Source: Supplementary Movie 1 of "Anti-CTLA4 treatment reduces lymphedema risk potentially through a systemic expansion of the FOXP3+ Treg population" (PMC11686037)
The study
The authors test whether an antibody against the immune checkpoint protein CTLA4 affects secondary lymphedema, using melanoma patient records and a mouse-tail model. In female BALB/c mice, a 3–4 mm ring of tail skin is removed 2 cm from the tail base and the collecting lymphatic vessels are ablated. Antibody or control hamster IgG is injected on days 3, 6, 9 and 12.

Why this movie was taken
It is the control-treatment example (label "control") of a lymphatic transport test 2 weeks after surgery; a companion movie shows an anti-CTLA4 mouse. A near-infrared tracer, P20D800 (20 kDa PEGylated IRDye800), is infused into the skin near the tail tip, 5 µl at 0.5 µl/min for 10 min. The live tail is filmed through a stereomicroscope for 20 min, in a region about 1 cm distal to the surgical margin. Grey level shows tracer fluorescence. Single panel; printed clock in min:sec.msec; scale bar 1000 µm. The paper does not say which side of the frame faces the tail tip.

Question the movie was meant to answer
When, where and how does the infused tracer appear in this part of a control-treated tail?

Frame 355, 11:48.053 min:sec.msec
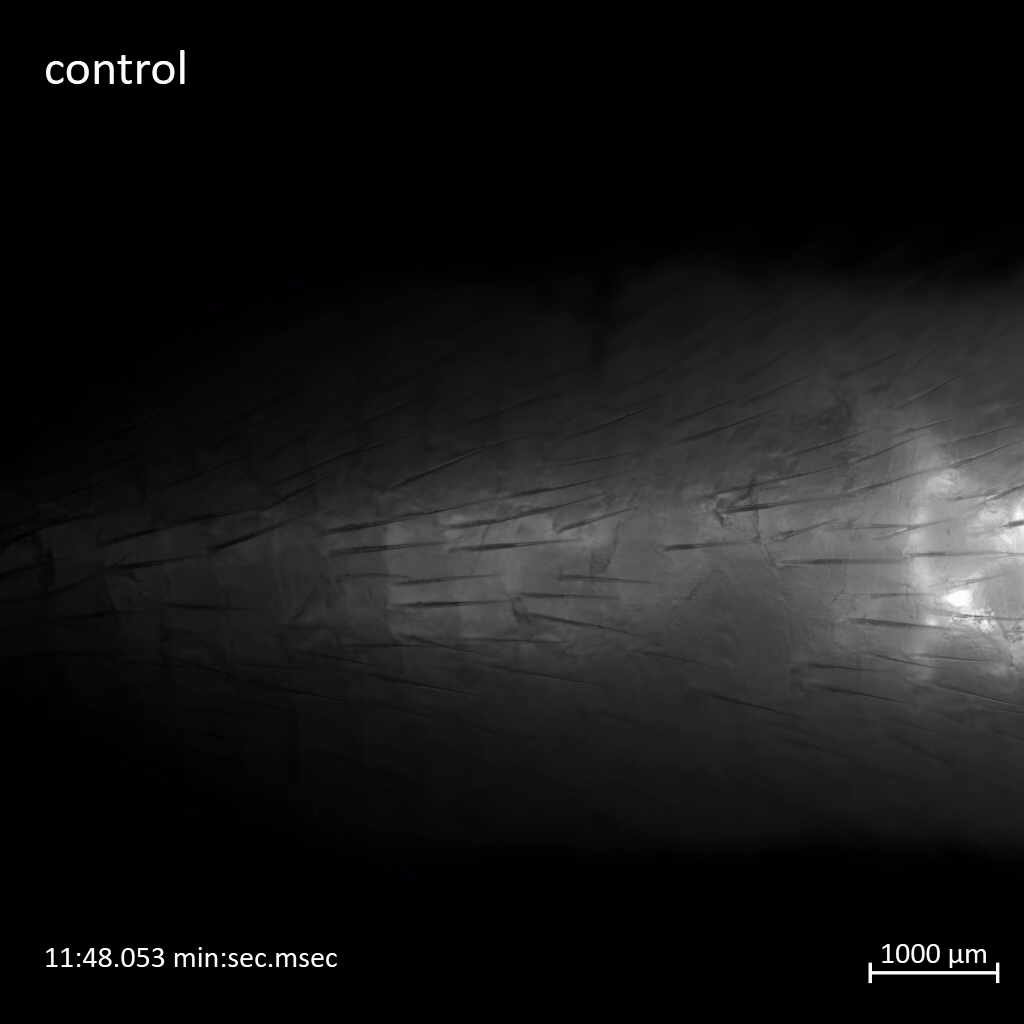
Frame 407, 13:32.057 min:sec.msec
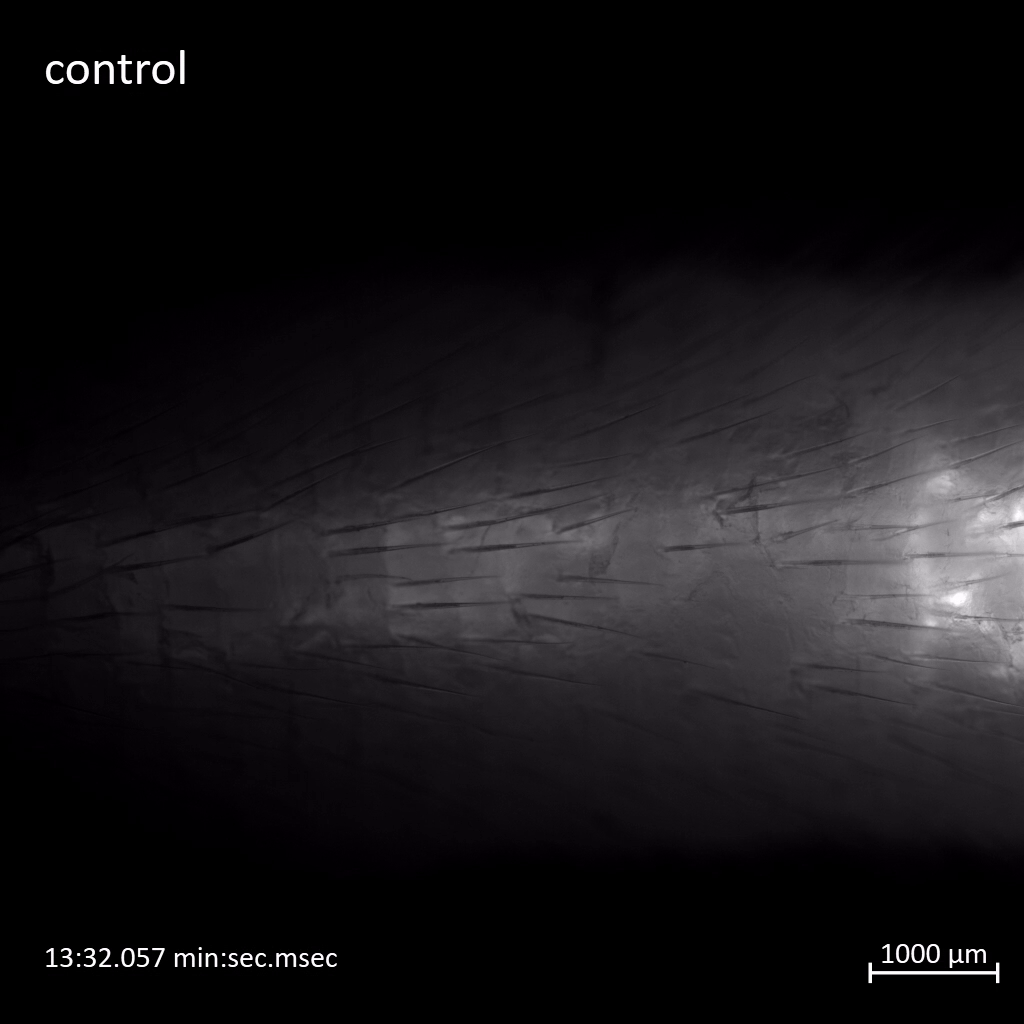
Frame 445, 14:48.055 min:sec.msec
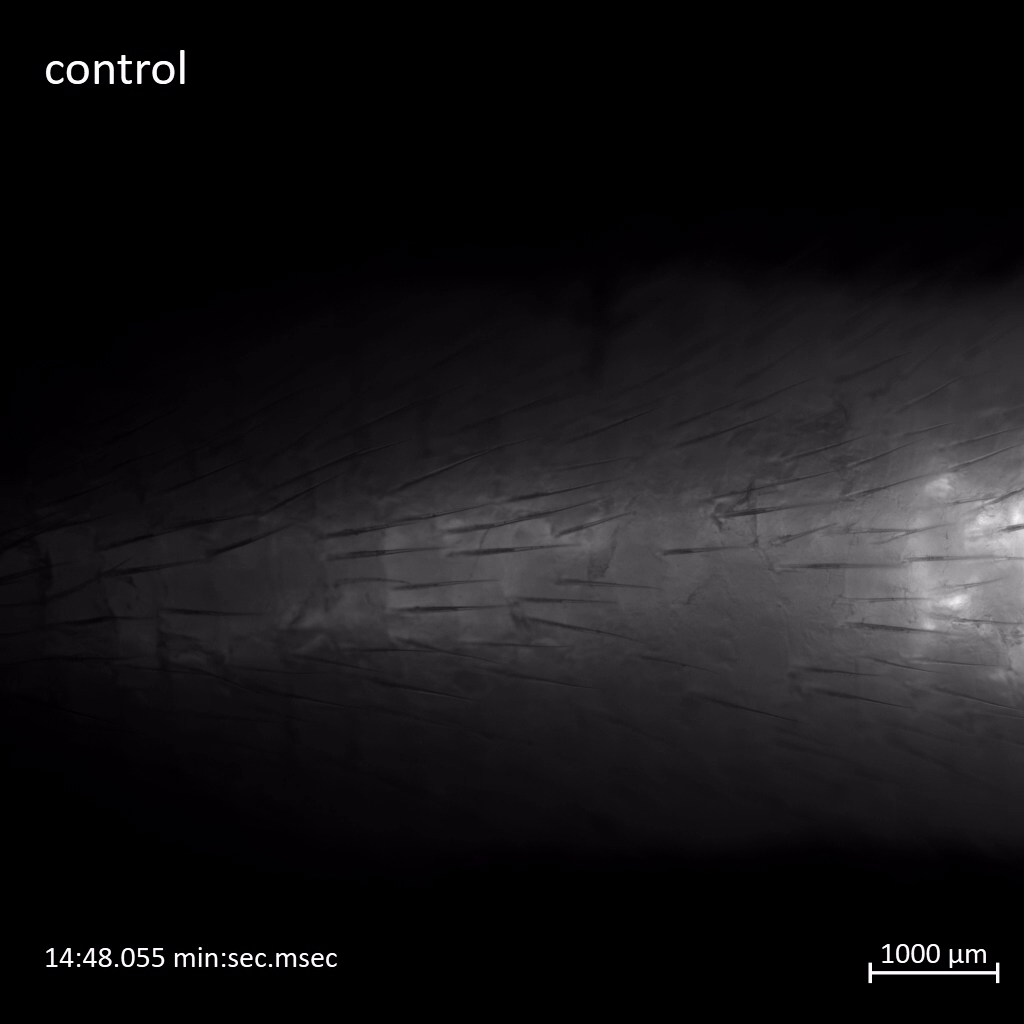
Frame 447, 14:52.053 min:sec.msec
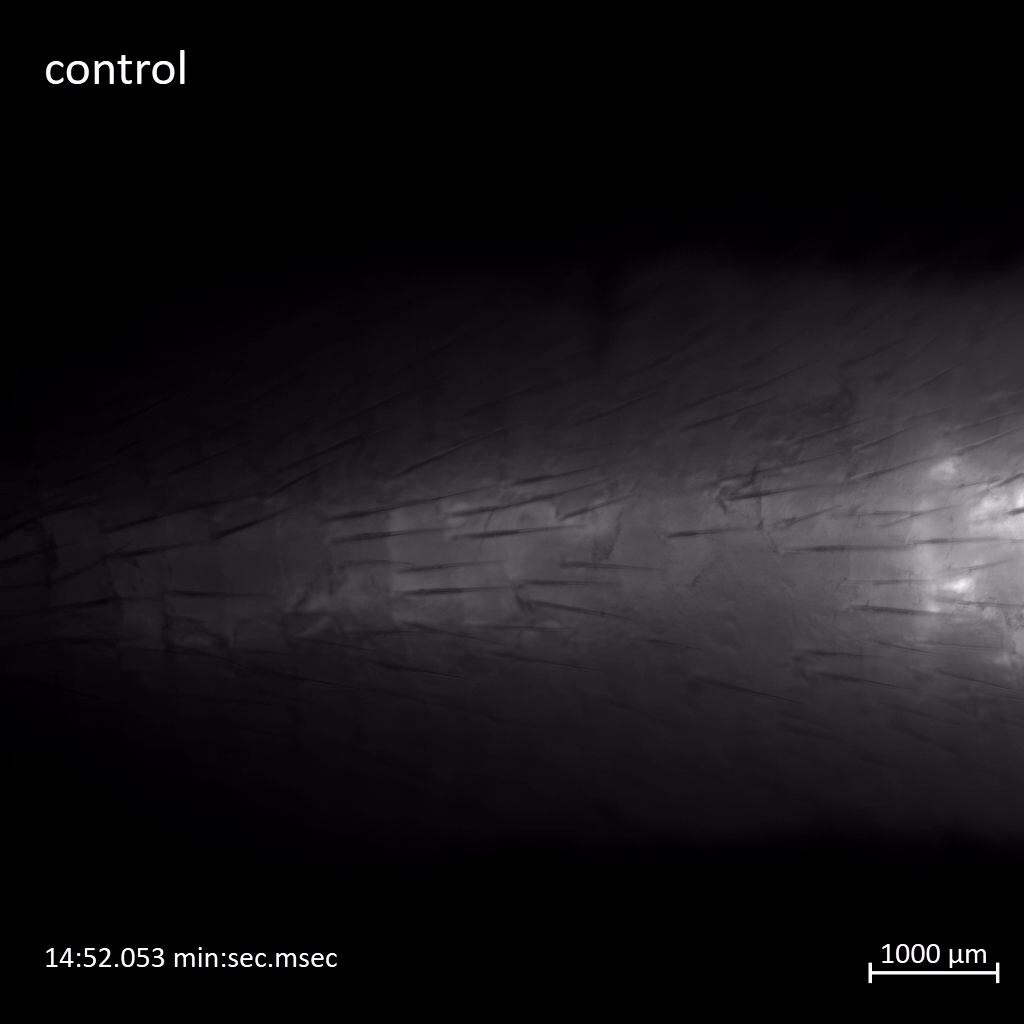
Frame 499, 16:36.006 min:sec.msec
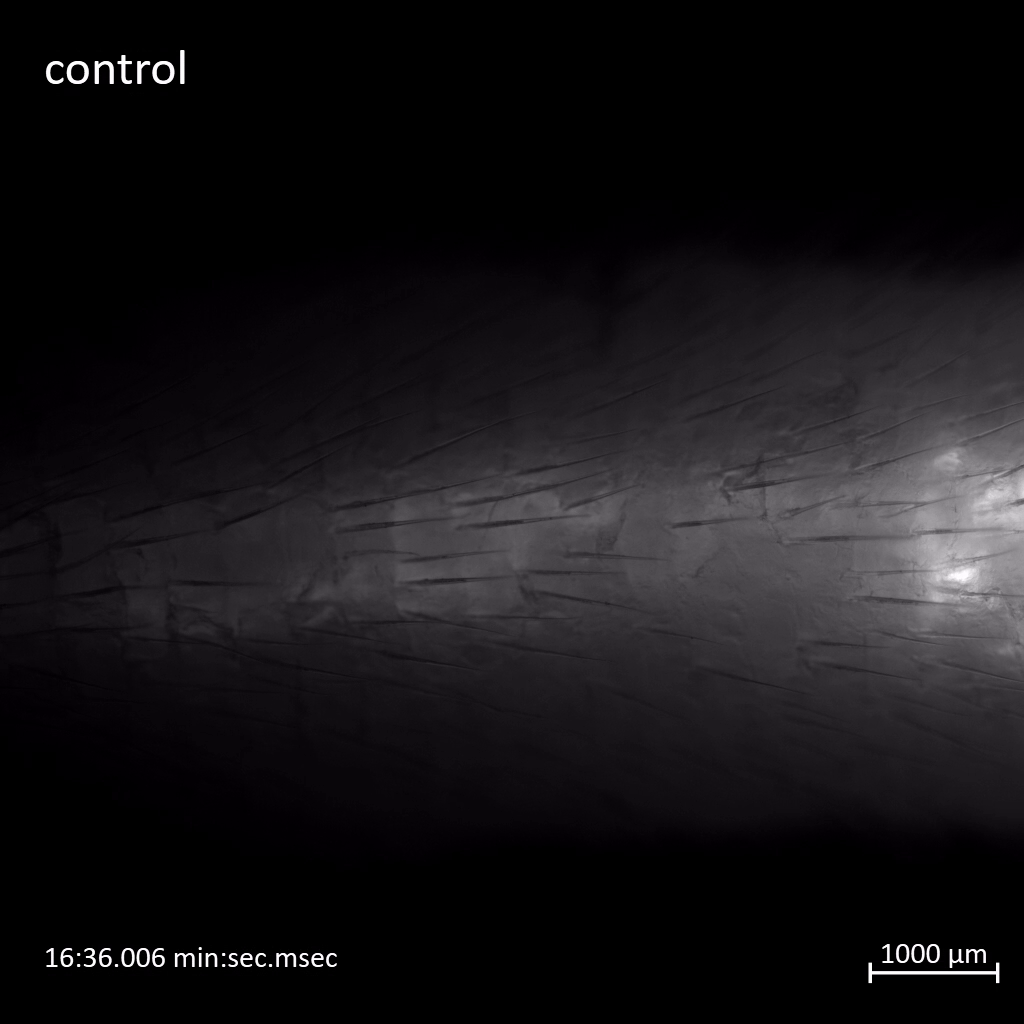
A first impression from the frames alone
A one-sided strip keeps filling for about 8 min after general filling stopped, and its zone of strongest gain appears to shift toward the injury. Seen: scale-bordered patches brighten here from 11:48 to 18:20 while the distal skin dims or holds, so bleaching or dimmer illumination cannot be the sole cause. The largest gain first covers the last 2–3 mm, and by 16:36–18:20 it lies at the injury-side limit of the field. Inference: a second, slow transport phase runs without the infusion pump, along a preferred lateral route. A shift of roughly 1–2 mm over 4–5 min would be several µm/s, an order of magnitude slower than the first visible front and close to speeds reported for superficial lymphatic networks in mouse tail. It could be an early detour toward the gap, or seepage and pooling in front of it. The background predicts neither the asymmetry nor the two phases.

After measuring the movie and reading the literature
Pumping vessel fills skin strip in steps
In one control-treated mouse tail, a strip of skin on the presumed injury side kept brightening after the dye infusion should have ended, mostly in sudden steps timed with brief darkening of neighbouring stretches, as expected if a lymph vessel is pumping dye along segment by segment.

This rests on one control animal, and nothing in the movie shows a vessel wall or valve, so the cause is inferred. Late events go against a simple version: after frame 560, 0 of 3 upstream dips raise the strip, and over the whole period a narrow-window timing test is not significant (p=0.09).

The first reader's observation holds. With frames registered to hairs, the strip nearest the presumed injury side doubles between 11:48 and about 18:10 (15.4 to 32.9), while its mirror strip stays within about 10% away from the extreme frame edge. The tail jumps by about 130 µm at frame 447, but more than a third of the gain came earlier, with drift under 40 µm.

The interpretation needs changing. The strip does not fill as a slow front. Its trace is a staircase. Just distal to it, a compartment about 1.4-1.8 mm long repeatedly darkens within seconds and refills over 10-20 s; a second one further distally does so mostly at other times. In several difference images one loses signal as its injury-side neighbour gains. Automatic detection finds 11 such dips; the strip is higher after 8 of 11, namely all 8 up to frame 534. Up to frame 545, 16.5 of 17.5 grey levels of gain fall in event windows covering 44% of the time (p=0.011), or 13.8 in 29% (p=0.016). The mirror gains 2.3 in the wide windows, possibly scattered light. In the two clearest steps about 1 mm brightens in one 2 s frame. The apparent 12 µm/s shift is thus mainly a by-product of successive compartments being loaded.

The best reading is pumping of a collecting lymphatic, lymphangion by lymphangion. The companion anti-CTLA4 movie, 1 of 1, shows similar local pulses, with its injury-side segment filling during infusion rather than after it. One-sidedness needs no special detour: the bright compartments follow a path that steps across the midline. A detour or pooling at the gap cannot be tested here.

The paper already plots pulsation frequency and amplitude (Fig. 3F, Suppl. Fig. 4E), with about four control mice near 1/min. I found no stepwise or delayed segment filling in it, and its transport readout uses only 10 and 20 min. Contraction-made packets in mouse tails are published (nearest PMC6639358). What remains new is small: stroke-by-stroke loading of one segment after infusion in one tail whose collectors had been ablated. Scoring the raw movies of all ten controls segment by segment would show whether it is general.

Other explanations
- Slow interstitial seepage or capillary-network creep (first reader), about 10% as main cause. FOR: half-gain time shifts with distance; skin below the strip gains too. AGAINST: plateaus between steps and same-frame rise over about 1 mm. Slow leakage from the vessel may add a part; 1.0 of 17.5 (wide window) to 3.7 of 17.5 (narrow) lies outside events.
- Tail motion, height or uneven light, about 6% as main cause. FOR: 130 µm jump at 447, later creep; a step at 449. AGAINST: more than a third of the gain precedes the jump, and the mirror is almost flat. It may inflate gain near the lower left edge after 447.
- Exposure, lamp or compression, about 2%. FOR: flashes at 386 and 510; small mirror gain in event windows, which scattered light would also give. AGAINST: opposite-sign changes in adjacent compartments; steps persist with flashes removed.
- Early detour around the gap, or pooling in front of it: untestable as an added element, because the gap is outside the field.

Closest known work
All by keyword passages, not in full.
- NEAREST: PMC6639358 (opened), mouse-tail lymphedema. Same: contraction makes packets as dye falls locally; sequential dye pooling by lymphangion; dominant side. Differs: one collector left intact; packet metrics. Left as new: stepwise loading of a segment after infusion in a tail with ablated collectors.
- PMC3744037 (opened), healthy rat tail: dominant and non-dominant collectors, arrival then slower steady state. Differs: bolus, no segment loading in passages read.
- PMC8123113 (opened): 20 kDa PEG-800 dye in a mouse tail, packets read as stroke volume. Differs: intact vessel left, LTB4 question.
- PMC9982568 (opened): rat-tail contracting sections about 1 cm, from intensity profiles along the vessel.
- PMC3979858 (not opened; search result only): NIR collector function in obese mice.

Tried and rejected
- Motion, roll, flashes and saturation: none explains the steps before 447.
- My first event list was hand-picked; automatic detection with flashes removed replaced it. It reproduced the gain up to 545 but exposed three late dips with falling signal and a non-significant narrow-window test over the whole period.
- Grey lost in A against grey gained in the strip was inconsistent between events, so no stroke volume is claimed.
- Pulse-rate difference between movies (about 1 against 5.7/min) is one animal each, not a treatment effect; other anti-CTLA4 segments beat at about 2-3/min after infusion.

